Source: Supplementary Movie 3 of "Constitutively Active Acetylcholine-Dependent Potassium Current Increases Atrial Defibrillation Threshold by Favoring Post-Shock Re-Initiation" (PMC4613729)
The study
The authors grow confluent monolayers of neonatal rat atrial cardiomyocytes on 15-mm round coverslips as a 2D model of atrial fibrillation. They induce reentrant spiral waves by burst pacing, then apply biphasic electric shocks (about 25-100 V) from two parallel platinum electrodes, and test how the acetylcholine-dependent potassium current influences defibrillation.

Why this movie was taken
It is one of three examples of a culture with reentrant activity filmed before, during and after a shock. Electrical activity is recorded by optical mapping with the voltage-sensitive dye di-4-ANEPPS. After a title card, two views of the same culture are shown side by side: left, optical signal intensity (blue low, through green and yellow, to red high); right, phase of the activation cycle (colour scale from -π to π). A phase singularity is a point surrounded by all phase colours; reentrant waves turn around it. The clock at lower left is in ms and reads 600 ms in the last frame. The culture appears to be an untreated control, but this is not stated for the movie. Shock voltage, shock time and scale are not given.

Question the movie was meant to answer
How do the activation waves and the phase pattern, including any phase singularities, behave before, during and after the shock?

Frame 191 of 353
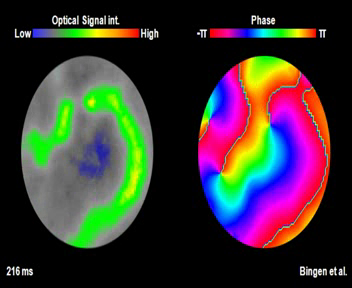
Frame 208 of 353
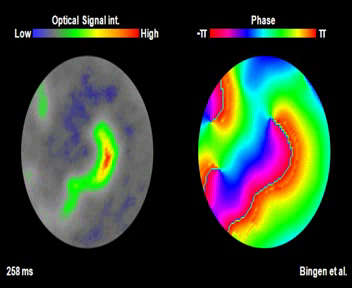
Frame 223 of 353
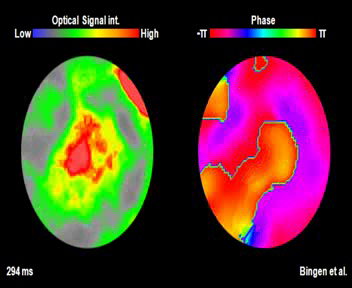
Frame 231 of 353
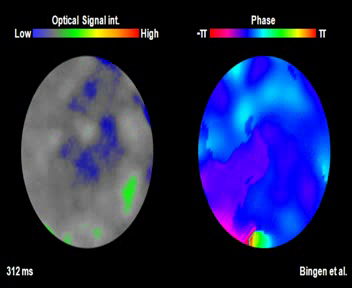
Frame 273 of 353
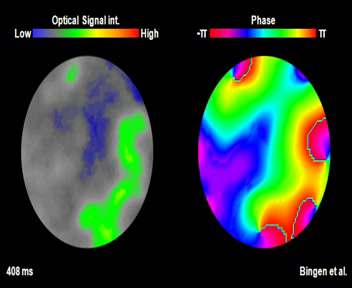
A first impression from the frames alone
The lower-edge rotor appears where the old front's recovery boundary met the rim. At 282 ms the phase step behind the central front reaches the lower rim, on its left-hand part. At 294 ms the surviving phase line still reaches the rim near there, and several phases crowd together. That point moves a short way along the rim by 330 ms and is later a counterclockwise core that sits slightly further inside the sheet (408-420 ms). So the new core is not at an arbitrary edge site: it starts on the border between just-activated and recovering cells left by the old wave. In other cardiac preparations, a shock across such a recovery gradient can create a critical point and new reentry. If that applies here, the timing of the shock relative to the front would predict the new core's site and handedness. Reinitiation would then be an imprint of the old reentry, though not survival of its core. The main caveat is that phase is unreliable around the shock.

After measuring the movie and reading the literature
New rotor starts on the old wave's tail
In one recording of a failed shock, a new rotating wave appeared almost at once near the place where the tail of the old wave met the lower edge of the heart-cell sheet; the paper shows this core and already proposes that incomplete excitation of just-fired cells causes it.

The decisive test, shocks given at chosen times in the same culture, is not possible here: there is one shock and one lower-rim core. What follows describes that core; its cause is inferred.

The observation holds. Before the shock three singularities are steady, the central one counterclockwise (+1), with a cycle of about 66 ms. At 276-294 ms a phase step runs from that core to the lower-left rim. Compared with the pattern one cycle earlier, it follows a single phase level (R 0.99, sheet 0.43), so it looks like a contour of recovery time, though the phase method smears the shock backwards and may shape it. A +1 singularity sits at its rim end in 8 of 8 steps from 294 to 336 ms with three loop sizes. In the intensity panel, activation creeps along the lower rim from 116 degrees at 300 ms to 92 at 330 and 68 at 354, then the front returns to this arc at 390 ms. The signal is weak on part of this path and a small near-simultaneous peak precedes it, but the rotation is not only a phase artefact.

The likely mechanism is that the shock excited recovered tissue, poorly depolarised tissue that had just fired, and the excited side then spread slowly one way into it. The authors propose this. Their Fig 4 is this recording and circles the lower core; Figs 6b and 7a show the just-fired zone meeting the rim beside it. The text names the borders of such zones as sites of new cores and discusses the critical-point hypothesis. The finding is in the source paper.

The stronger claim, that shock timing predicts site and handedness, is not established. The contour crosses the rim three times: two crossings have a lasting core nearby and one has none. Of three new cores, two lie within 12 degrees of a crossing, which chance alone gives about one time in ten. The top-left core is first resolved only at about 348 ms, and the right-rim core lies off the contour. Handedness matches the gradient in two of two usable cases, which could be chance. In Movie 1 a comparable step led to no core in 7 of 7 steps; Movie 2 has one rim charge that I did not test. The border is at most a permissive site.

What remains new is small. The lower core has the handedness of the lost central core, and no sampled step lacks a +1, whereas the text describes synchronisation before new cores form. At 294 ms separate +1s are present about 100 px apart and only the lower remains at 300 ms. I read them as two ends of one border, not a core that moved, but 6-ms sampling and unreliable phase leave this open.

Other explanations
1. Phase artefact (0.07 for the core; larger for the step): the step appears up to 15 ms before the shock, so the phase method spreads the shock backwards, and the pre-shock rim -1 is such noise. Agreement with an isophase may partly reflect that method. Against, for the core: 8 of 8 steps with 3 of 3 loop sizes, and rim motion in the intensity display.
2. Survival or displacement of the old +1 core (0.15): same charge, and no sampled step lacks a +1. Against: at 294 ms separate +1s exist at (280, 122) and (252, 220), about 100 px apart, and the upper one is gone at 300 ms. At 6 ms per step, and with unreliable phase there, it is not excluded as a topological exchange.
3. Fixed rim defect or electrode effect (0.15): Fig 4a marks electrodes at upper right and lower left, and the lower core is near a lower-left mark. Pre-shock waves cross this arc each beat without a core, and the authors' unpaced shocks gave none. One shock cannot exclude it.
Rivals are not mutually exclusive with the best reading, so these do not sum to 1.

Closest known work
Nearest: PMC4613729 (source, opened): same culture, same core, same mechanism. Left as new: the handedness match (2 of 2, one shock), the isophase count and the lack of a synchronised interval at the lower core.
PMC3215707 (opened, passages): simulation; a stimulus in a wave's refractory tail is blocked one way and gives counter-rotating spirals. Same principle; local stimulus in a model, no shock during reentry.
PMC7194403 (opened, passages): biphasic shocks and virtual electrodes in rat hearts; the passages read do not give core sites.
PMC3038668, PMC3590574 (search openings only): related models.
The original critical-point papers were not opened; known through the source's discussion.

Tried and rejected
Tested the isophase rule on all 3 rim crossings and all 3 new cores: 2 of 3 each, near chance. Looked for repeats: Movie 1 negative, Movie 2 one untested candidate. Corrected from my first draft: Movie 2's upper-left rim charge is not merely brief noise. Discarded charges at 288-294 ms along the step and at 348-360 ms in the left-centre as seam noise. A check returned no output and was rerun as checks. Searches in checks gave little of use. Not run, as the tool budget was spent: signal amplitude against time since last activation over the whole sheet, and the border test in Movie 2.

